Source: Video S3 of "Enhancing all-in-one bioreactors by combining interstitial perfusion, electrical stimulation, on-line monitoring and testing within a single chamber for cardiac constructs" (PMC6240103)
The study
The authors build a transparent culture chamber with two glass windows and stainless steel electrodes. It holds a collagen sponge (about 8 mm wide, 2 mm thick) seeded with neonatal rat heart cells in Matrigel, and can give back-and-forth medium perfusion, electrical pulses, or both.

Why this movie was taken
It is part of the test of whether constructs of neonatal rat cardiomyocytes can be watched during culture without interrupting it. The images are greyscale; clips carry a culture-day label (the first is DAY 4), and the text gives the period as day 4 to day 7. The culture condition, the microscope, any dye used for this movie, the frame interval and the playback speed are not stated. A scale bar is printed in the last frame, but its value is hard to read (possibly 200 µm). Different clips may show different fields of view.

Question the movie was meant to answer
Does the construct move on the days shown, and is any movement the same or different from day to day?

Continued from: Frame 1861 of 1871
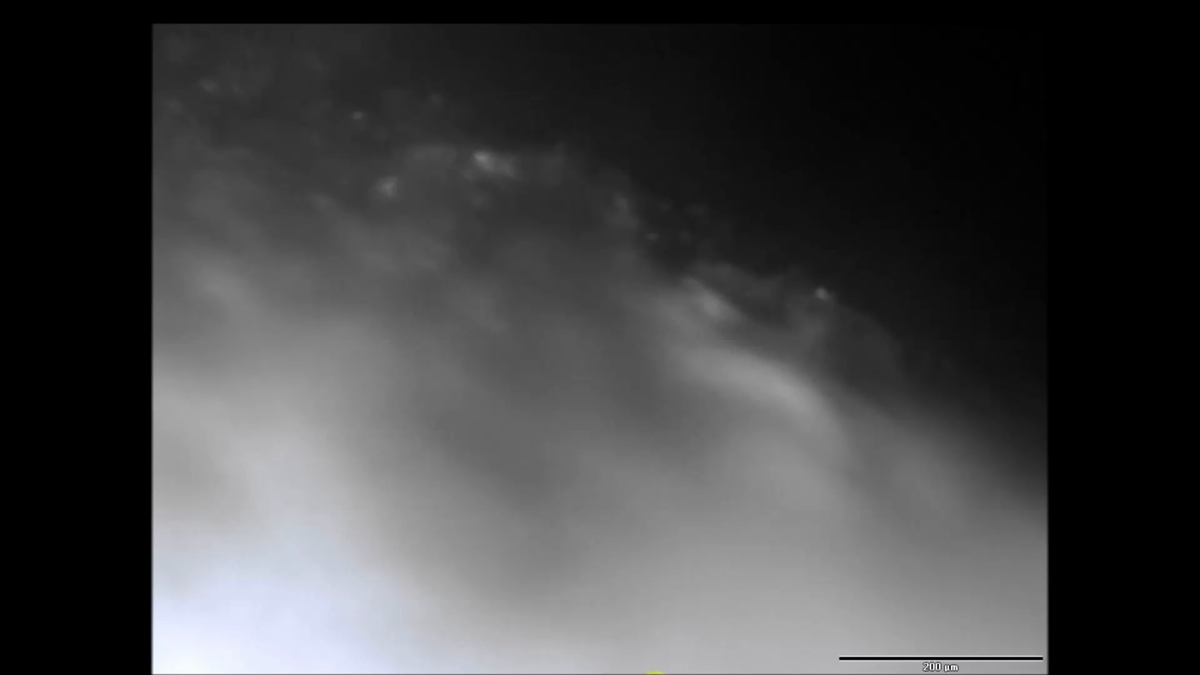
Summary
The construct is engineered heart muscle: neonatal rat heart cells held by Matrigel in a collagen sponge. In such tissue generally, action potentials spread through gap junctions, calcium triggers sarcomere shortening, and adhesions pass the force to the collagen, which recoils on relaxation.

At day 4 (frames 1-421) the margin already made about thirty small inward twitches, at most 0.5% of the field width. At day 5 (through 893) it beat regularly, about every 17 frames, moving some 3% of the field width, with deep tissue moving more and outlying haze less. At day 6 (through 1325) it beat every 16-17 frames and moved about 4%, the margin travelling about 1.3 times as far as outlying bodies. At day 7 (1329-1861) about 21 beats of 10-15 µm drew marginal bodies together; their spacing lengthened from about 19 to 21-22 frames, and beating stopped after frame 1749. A passive slide of roughly 80 µm along the margin ran on throughout. The reversible, converging shifts are probably coupled cardiomyocytes loading the collagen; the slide is probably settling or stage drift. Frame numbers give no real time.

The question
Yes: the construct moves on all four days, and the movement differs. Day 4 shows slight twitches, probably faster than later but barely resolved; days 5 and 6 show large, regular, similar beats; day 7 shows smaller, slower beats that pause before the clip ends. Rates were read from every fourth frame and compare only if the clips share a playback speed. Fields differ, only day 7 has a scale bar, and perfusion and pacing are unknown, so whether contraction itself changed is unresolved. Cell-driven beating is likely: motion rises fast and relaxes slowly, is graded toward deep tissue, and on day 7 brings points together. A companion movie of a construct in the same chamber, labelled as calcein-stained and spontaneously beating, shows similar rhythmic motion. It is still not proven here.

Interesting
1. On days 5 and 6 deep tissue or the margin beside it moves more than outlying material. Contractile cells may be concentrated inside, with a passive, compliant edge. Confidence is moderate, since depth and flow could contribute. Track displacement at several depths with perfusion off, image calcium, then stain for cardiac troponin and vimentin.

2. Day 7 beating slows, then stops with little loss of amplitude. This suggests failing excitation, perhaps the end of a burst as in rat fibrin-based heart tissue [PMC4160570], or loss of pacing or light damage. Confidence in the pause is high, in its cause low. Record longer with known timing, varied light dose and pacing on and off, while following voltage or calcium, and use blebbistatin to confirm that the motion is contraction.

3. Small bodies, roughly 8-25 µm on day 7, persist along the margin. They could be poorly spread or dying cells, clusters or matrix fragments. Confidence in their identity is low. Nuclear, live/dead and troponin stains could separate these, and following one field daily would show whether they spread.

